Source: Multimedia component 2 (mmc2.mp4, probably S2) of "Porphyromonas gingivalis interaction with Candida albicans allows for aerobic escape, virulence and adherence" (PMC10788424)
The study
The authors grow the oral bacterium P. gingivalis together with the fungus C. albicans and examine their metabolic and physical interactions, using cultures, a microfluidic flow system and electron microscopy.

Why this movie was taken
It belongs to the flow experiments. C. albicans was left to settle in a serum-coated channel, then given medium for 2.5 h to form hyphae. P. gingivalis stained with the green dye CFSE was then flowed through at 0.5 dyne/cm². Single panel: brightfield (grey) shows C. albicans; green fluorescence shows labelled P. gingivalis. 20× objective; the methods give one image every 5 min for 2 h; the printed clock runs from 00:00 to 02:00 hours. Scale bar 50 µm. The file does not name the strains: the bacterium may be W83 or ATCC 33277; the fungus is probably wild-type SC5314, but this is not stated.

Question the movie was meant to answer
How do the flowing bacteria behave around C. albicans over time, and where, if anywhere, does green signal appear?

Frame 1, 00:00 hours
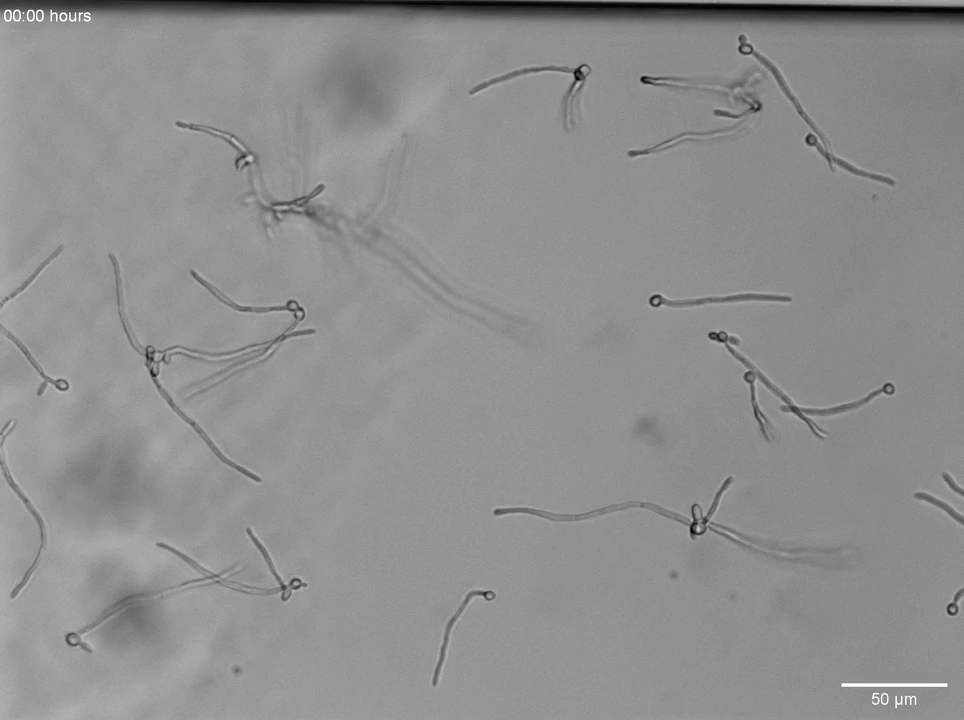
*Candida albicans* has switched from yeast to hyphal growth and now forms a sparse scaffold for incoming bacteria. Round mother cells, probably anchored to the serum coat by wall adhesins, have each sent out one or more narrow, near-parallel-sided filaments, mostly about 45–95 µm long after 2.5 h in medium. Such hyphae extend at the tip, where polarised secretion delivers new membrane and wall. Several filaments blur along their length, so they probably rise out of the focal plane into the lumen, where flow can reach them from all sides.

The second partner, *Porphyromonas gingivalis*, is a non-motile, anaerobic rod about a micrometre long, so flow must carry it to the fungus. In other work, hyphal Als3 binds its surface protein InlJ, loss of the fimbrial protein FimA did not reduce binding, and attachment to yeast-form cells was rare (PMC5915736). Its gingipains also bind Als3 (PMC6416349). CFSE covalently tags bacterial proteins, so its signal locates labelled cells but does not prove they are alive.

The experiment asks whether bacteria can attach and stay attached under 0.5 dyne/cm² of shear, and whether they prefer hyphae, mother yeast or the coated floor between them. No CFSE signal is visible on any of these surfaces yet, so this frame serves as the baseline before detectable colonisation.

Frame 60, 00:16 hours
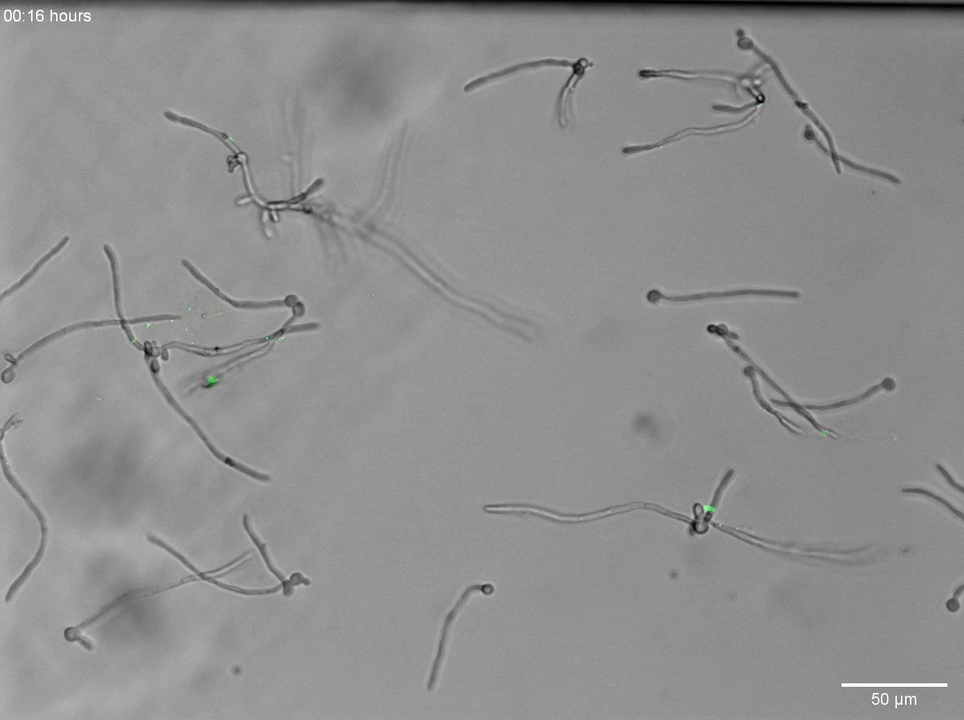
*P. gingivalis* has begun to colonise the hyphae, mainly at a few sites and partly as clumps. By 00:04 a CFSE speck sits on a filament beside the mother-cell cluster, and a dark body has caught on a neighbouring raised hypha. That body shows CFSE by 00:08; at about 6 µm it must hold many rods, so it probably arrived as an aggregate. A second clump lodges at a branch base at 00:10. Both stay put under shear, implying firm attachment, though adhesin binding cannot be separated from snagging. Dark nodules without clear CFSE on other hyphae remain unidentified.

Where several hyphae converge, faint unlabelled threads trail about 30–40 µm downstream from the tips by 00:02, well before the first CFSE trace there at 00:14. The labelled deposit therefore did not make them; they may be a sticky polymer or loose wall material drawn out by flow, and could act as an early trap.

Around 00:12 one germinated *Candida* cell is replaced by another with its filament facing the opposite way, probably the same cell swung round by flow or a new arrival. CFSE specks then persist near its tip, some off the hyphae, so attachment is not exclusively hyphal.

Meanwhile several tips advance about 5 µm, roughly 0.3 µm/min, so early bacterial contact has not stopped hyphal growth.

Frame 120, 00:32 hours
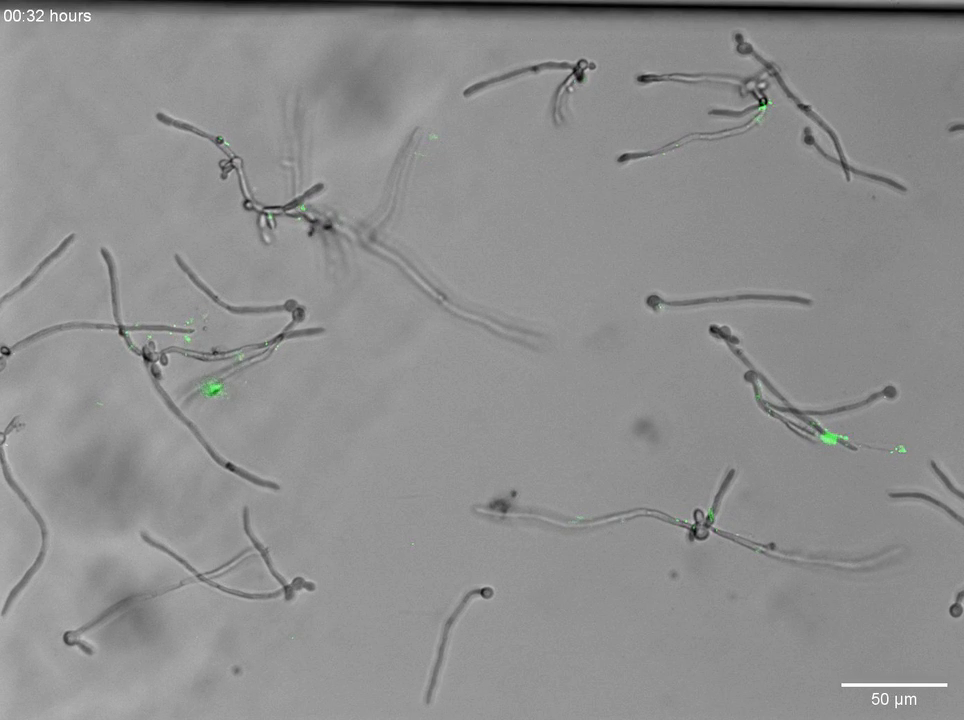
*P. gingivalis* now builds patchy deposits on the *Candida* scaffold, mostly where filaments cross, branch or already hold bacteria. A large CFSE clump appears where hyphae converge by 00:18 and persists. The thread that has trailed from these tips since 00:02 gains a labelled cluster at its far end, about 30 µm from the clump. Because the thread came first, bacteria are settling on a pre-existing strand; its material, perhaps matrix, released DNA or fungal wall polymer, is unknown. Labelled cells also collect at the mother cell of a multi-branched fungus from 00:20 and along the base of one of its hyphae by 00:28.

The clump on the raised hypha nearly doubles in area between 00:28 and 00:32, widening from about 9 to 13 µm. Bacterial division takes hours, so recruitment fits better, though refocusing could contribute. The branch-base deposit changes shape and dims slightly for a few minutes, but its bright core stays, so firm attachment still fits there. A dark aggregate caught near a hyphal tip by 00:20 lacks clear CFSE and remains unidentified.

Several isolated hyphae and most of the floor stay bare, suggesting capture depends on local geometry and bacterial coaggregation, not fungal wall alone. Tips still advance about 0.3–0.4 µm/min.

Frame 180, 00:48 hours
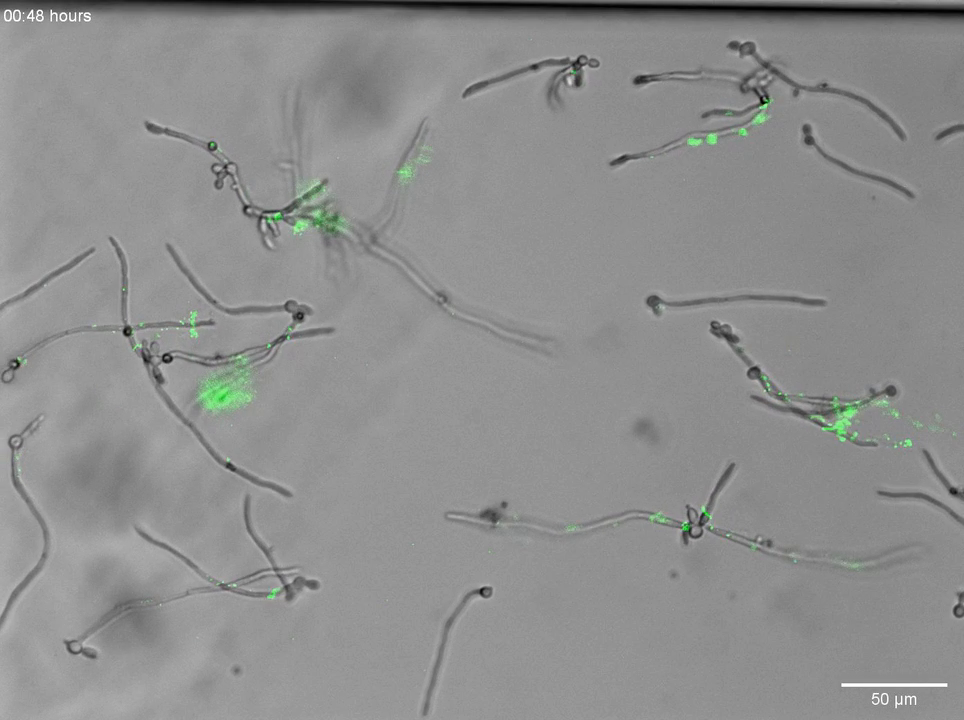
*P. gingivalis* colonisation now accelerates, mostly by enlarging established deposits. The raised-hypha clump widens from about 13 to 29 µm, largely by 00:42. Such growth within 16 min is implausible for this slow grower, so captured bacteria probably recruit others by coaggregation, although loosening or refocusing could add width. Dark material in the raised tangle at 00:34 shows CFSE by 00:38–00:40, and more accumulates by 00:48. Separate clumps seed one branch of the multi-branched fungus, while its siblings stay nearly bare.

Where hyphae converge, the compact deposit opens into a network between 00:40 and 00:42, as its hyphae shift and a previously overlapped filament end swings clear. The labelled area there doubles in that single step, so flow moving the fungus probably pulled the deposit open, with capture or exposure of more cells adding to it. Labelled fragments trail outward by 00:44, which strengthens the streamer idea, but matrix or DNA remains unproven.

Tips still advance about 0.35–0.5 µm/min. One outgrows its bacterial cluster by nearly 10 µm, as expected if new wall forms ahead of attached cells. Two crossed hyphae separate by 00:44, again showing that flow can rearrange the scaffold. Isolated hyphae and the floor remain largely bare.

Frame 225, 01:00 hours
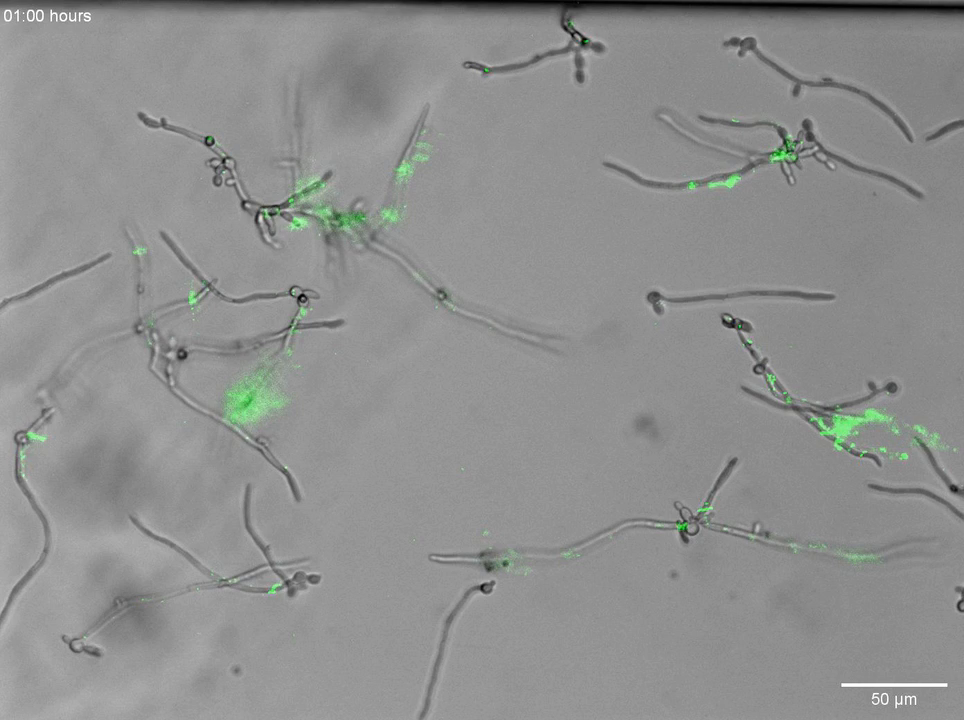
Flow is now remodelling the colonised scaffold, and *P. gingivalis* stays attached as its hosts move. By 00:52 the crossed hyphae beside the large raised clump have shifted, and some lift out of focus. The clump moves about 15 µm but remains linked to its hypha by a fan of CFSE signal. Between 00:58 and 01:00 the multi-branched fungus swings about 25 µm away from one neighbour and comes to lie against another, carrying bacteria on its branch and around its mother cell. A small fungus beside the channel wall and the colonised one at the convergence shift in the same two minutes, while most others stay still, so a brief local surge in flow is possible. Attached bacteria probably add drag, but weak fungal anchorage could suffice.

At 00:52 a labelled rod-shaped mass about 10 µm long appears at once on a mother cell near the upstream edge and stays. It must have arrived already formed, so bacteria are delivered partly as aggregates, and mother cells can catch them.

Where hyphae converge, the network thickens and lies closer to a neighbouring filament by 01:00, partly because its fungus moved. The unidentified dark body near a hyphal tip gains surrounding CFSE from 00:54, as that hypha swings about 15 µm. Either bacteria were captured there or the movement brought them into focus.

Tips still advance about 0.25–0.4 µm/min, and at least one isolated hypha remains bare.

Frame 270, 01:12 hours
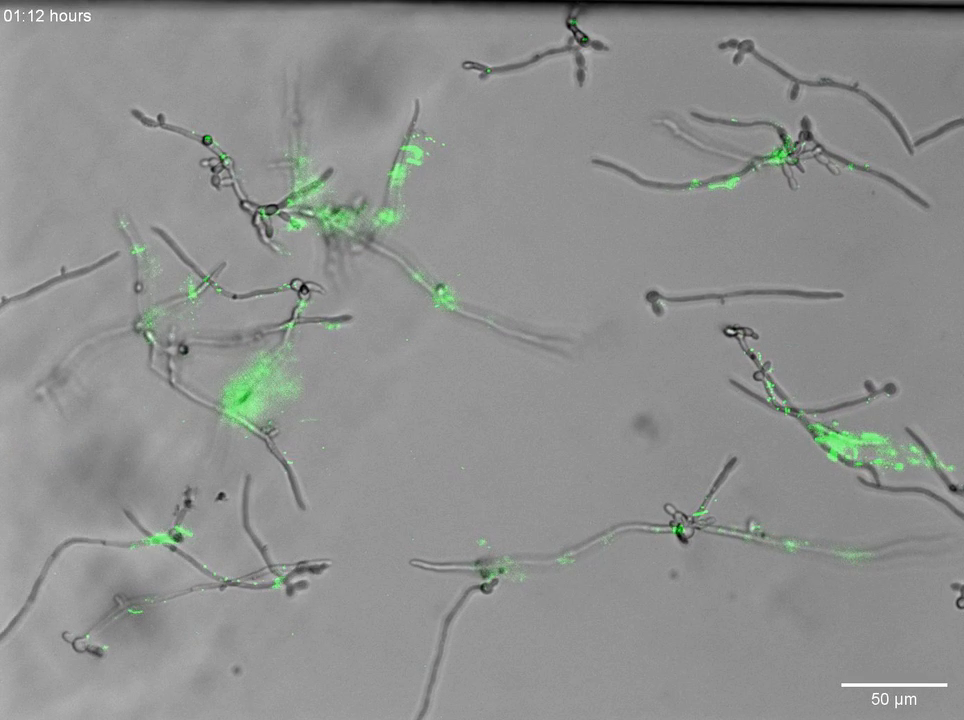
*P. gingivalis* continues to consolidate existing deposits while also seeding new sites. Where hyphae converge, the open network fills in between 01:04 and 01:08, becoming a denser, elongated mass that overlaps the neighbouring filament. The large raised clump also keeps spreading, its labelled area rising by about half over these 12 min. Single labelled specks multiply along the upstream hypha, so both direct attachment and coaggregation probably contribute. A round *Candida* cell midway along the raised filament, previously carrying only specks, gathers a cluster by 01:08.

Between 01:10 and 01:12, a long fungus abruptly swings its mother-cell end about 85–90 µm and comes to rest against another hypha. Bacteria remain around that end, so the fungus can carry its bacterial load to new contacts. At least here, my early assumption of firm mother-cell anchorage fails; whether bacterial drag caused the release is unknown.

*Candida* keeps growing: a nearly bare isolated hypha extends about 0.36 µm/min and starts a small lateral outgrowth, probably a branch. A similar bump appears on another hypha.

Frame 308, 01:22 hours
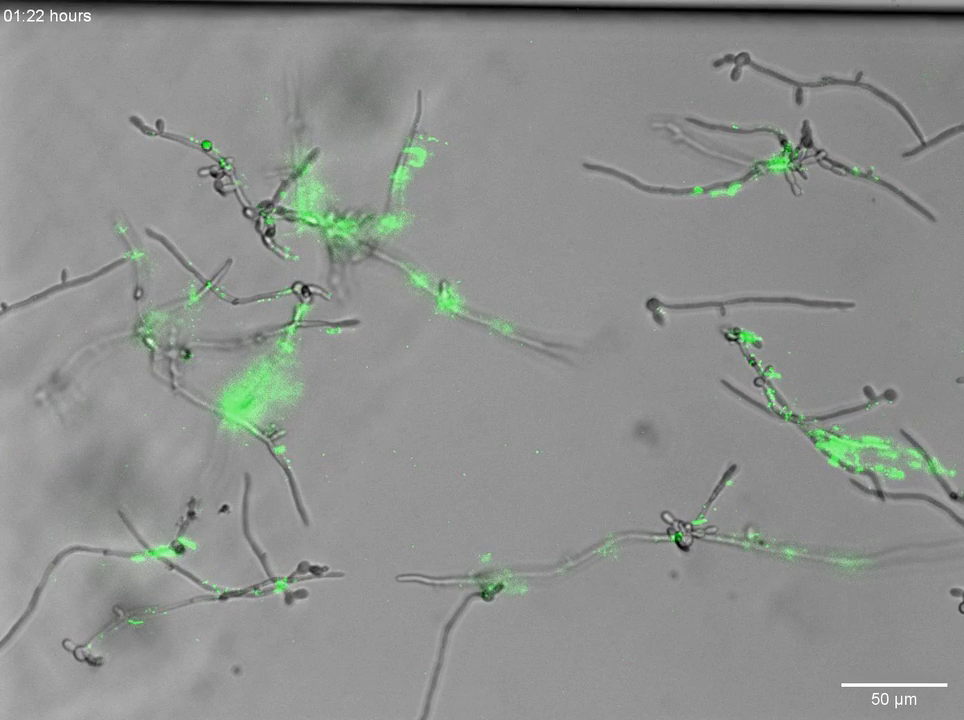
*P. gingivalis* now adds to almost every established deposit and starts to bridge hyphae, while one colonised *Candida* is lost. Between the large raised clump and the hypha crossing above it, a sparse trail of CFSE specks fills in from 01:18 to 01:22. This supports cohesive aggregates growing along existing links, though the binding material remains unidentified.

The round cell on the raised filament gains a larger cluster, with new patches on either side. A mother cell upstream of the convergence mass, bare at 01:12, carries a labelled clump by 01:22, so mother yeast can accumulate bacteria as well as hyphae.

Between 01:16 and 01:18, the small fungus beside the channel wall vanishes with its few attached bacteria. It was probably swept away by flow; because its load was light, weak fungal anchorage may matter more than bacterial drag.

Tips advance about 0.4–0.6 µm/min. One hypha's tip reaches a speckled neighbour, and lateral bumps lengthen slightly, so heavier colonisation has not visibly halted fungal growth.

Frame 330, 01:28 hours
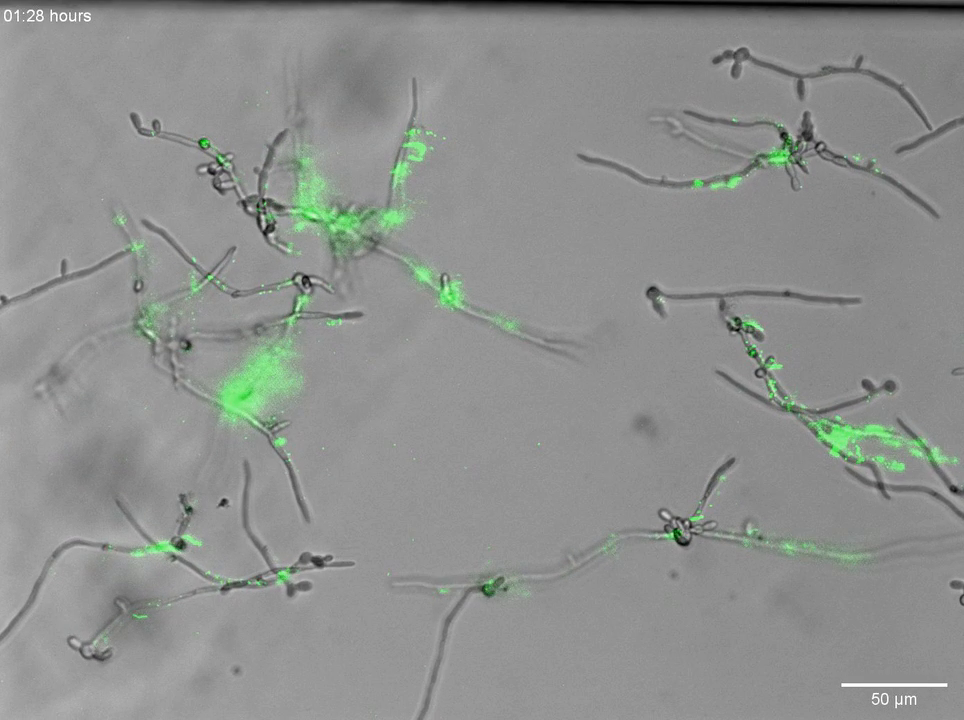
*P. gingivalis* mostly holds its existing deposits during these six minutes, while the *Candida* scaffold keeps moving and growing. Beside the dense tangle, one hypha swings about 15 µm at its tip, mostly by 01:26, pivoting near its mother-cell cluster while the neighbouring bacterial mass stays put. Apparent overlap there was therefore not firm binding to that filament; flow or tip growth probably moved it.

The large raised clump barely changes, so its earlier fast expansion has at least paused. On the long raised hypha that meets the isolated fungus below it, a new labelled clump about 5 µm across has lodged on the free arm by 01:26. At 01:28 this clump and the halo of the older deposit both fade as the whole filament drifts out of focus, so their dimming is not evidence that bacteria detached. CFSE meanwhile spreads further along a raised hypha downstream.

Several tips advance about 0.4–0.7 µm/min. A lateral outgrowth on the nearly bare isolated hypha now appears to meet the colonised mother cell below, or that cell's own outgrowth. Such growth could give bacteria a new bridge, but none have visibly crossed.

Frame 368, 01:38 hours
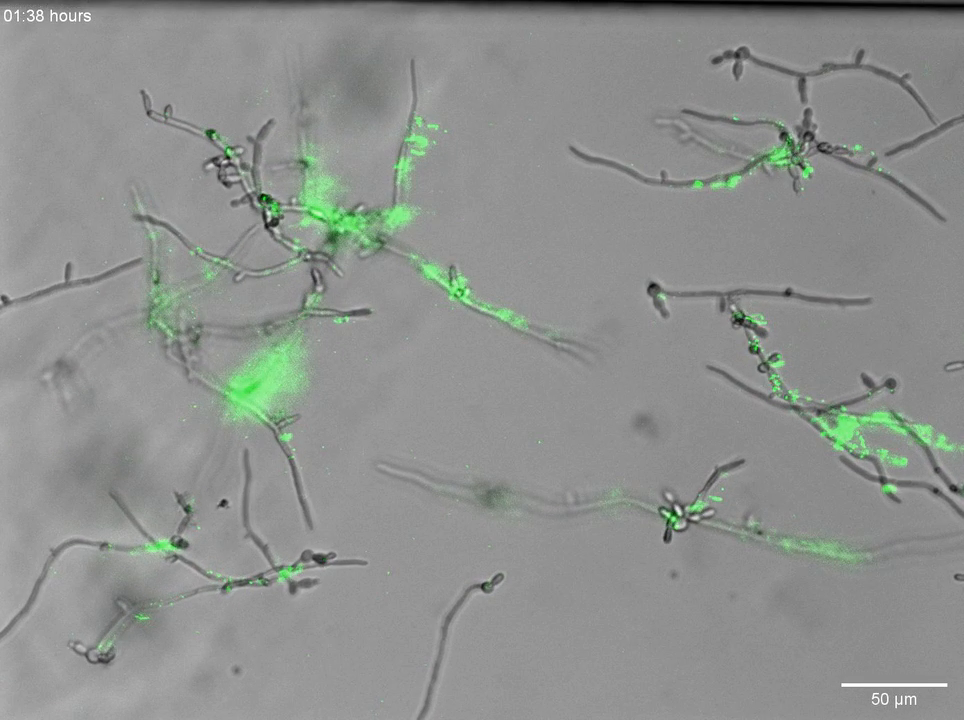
Flow now pulls apart *Candida* contacts that had not become firm joints, while most *P. gingivalis* deposits stay with their filaments. The long raised hypha lifts off a neighbouring mother cell by 01:30, holds nearly still until 01:34, then swings again by 01:36, moving its free end about 55 µm in total. The mother cell stays put with only a small CFSE spot, while the hypha carries most of the shared clump away. These bacteria had therefore not glued the two fungi together; the clump's dimming mostly reflects its rise out of focus.

Beside the dense tangle, another filament shifts abruptly between 01:36 and 01:38, pulling away from an upright cell and closing on the tangle's lower hyphae.

Downstream of that tangle, patches on one filament spread toward each other, with a thin labelled stretch still between them, probably by recruitment, though sharper focus contributes. A new labelled clump sits on a hypha below the convergence mass by 01:34 and persists. The large raised clump, steady until 01:34, spreads by about a tenth over the last four minutes, so its pause was temporary, although it is blurred and refocusing could add some of this. Several tips still extend about 0.5–0.7 µm/min.

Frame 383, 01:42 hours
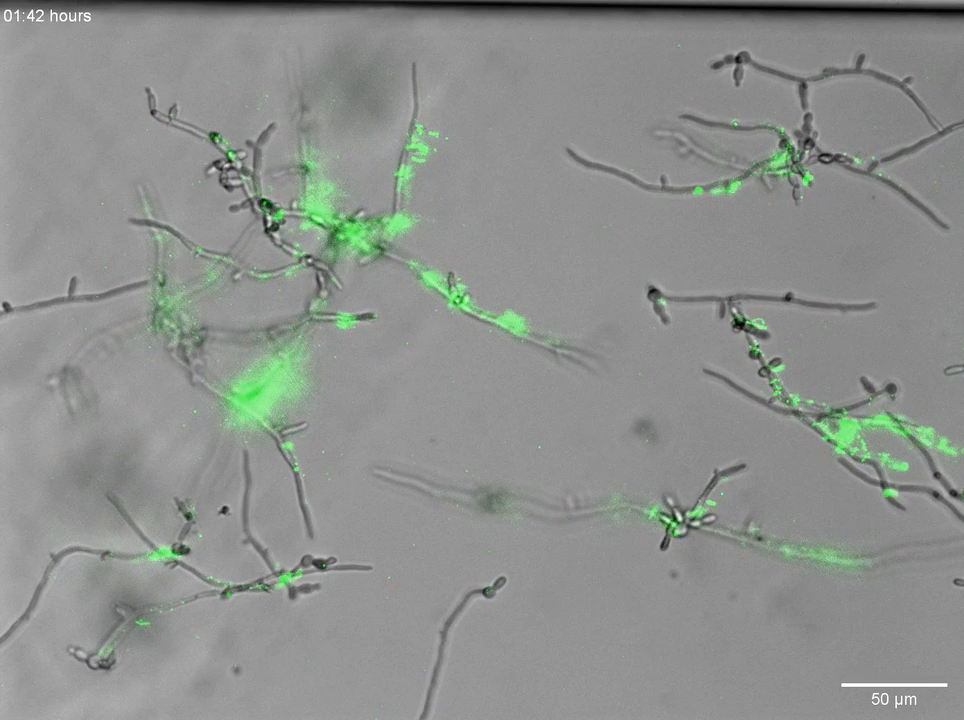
*P. gingivalis* keeps thickening selected footholds. On the short hypha below the dense tangle, scattered CFSE specks become a compact clump by 01:42. Local recruitment, or an arriving aggregate, is more likely than division in four minutes, though refocusing could contribute. On the filament downstream of the tangle, one narrow patch broadens into a clump, while the stretch upstream of it stays thin. The large raised clump edges outward again, by a few per cent.

The *Candida* scaffold is mostly quiet in this step. The dense tangle moves no more than its neighbours, a small shift shared by the whole field, and one of its lower hyphae again touches the upright cell it had left, so that contact is loose. The clearest real movement is at the upstream edge, where a nearly bare hypha swings its tip about 10 µm and comes to lie against a colonised raised filament. Near the multi-branched fungus, a tip closes on a neighbouring outgrowth at the pace of normal tip growth. Such contacts offer possible bridges, but none visibly carries bacteria across. Tips still advance about 0.4–0.7 µm/min.

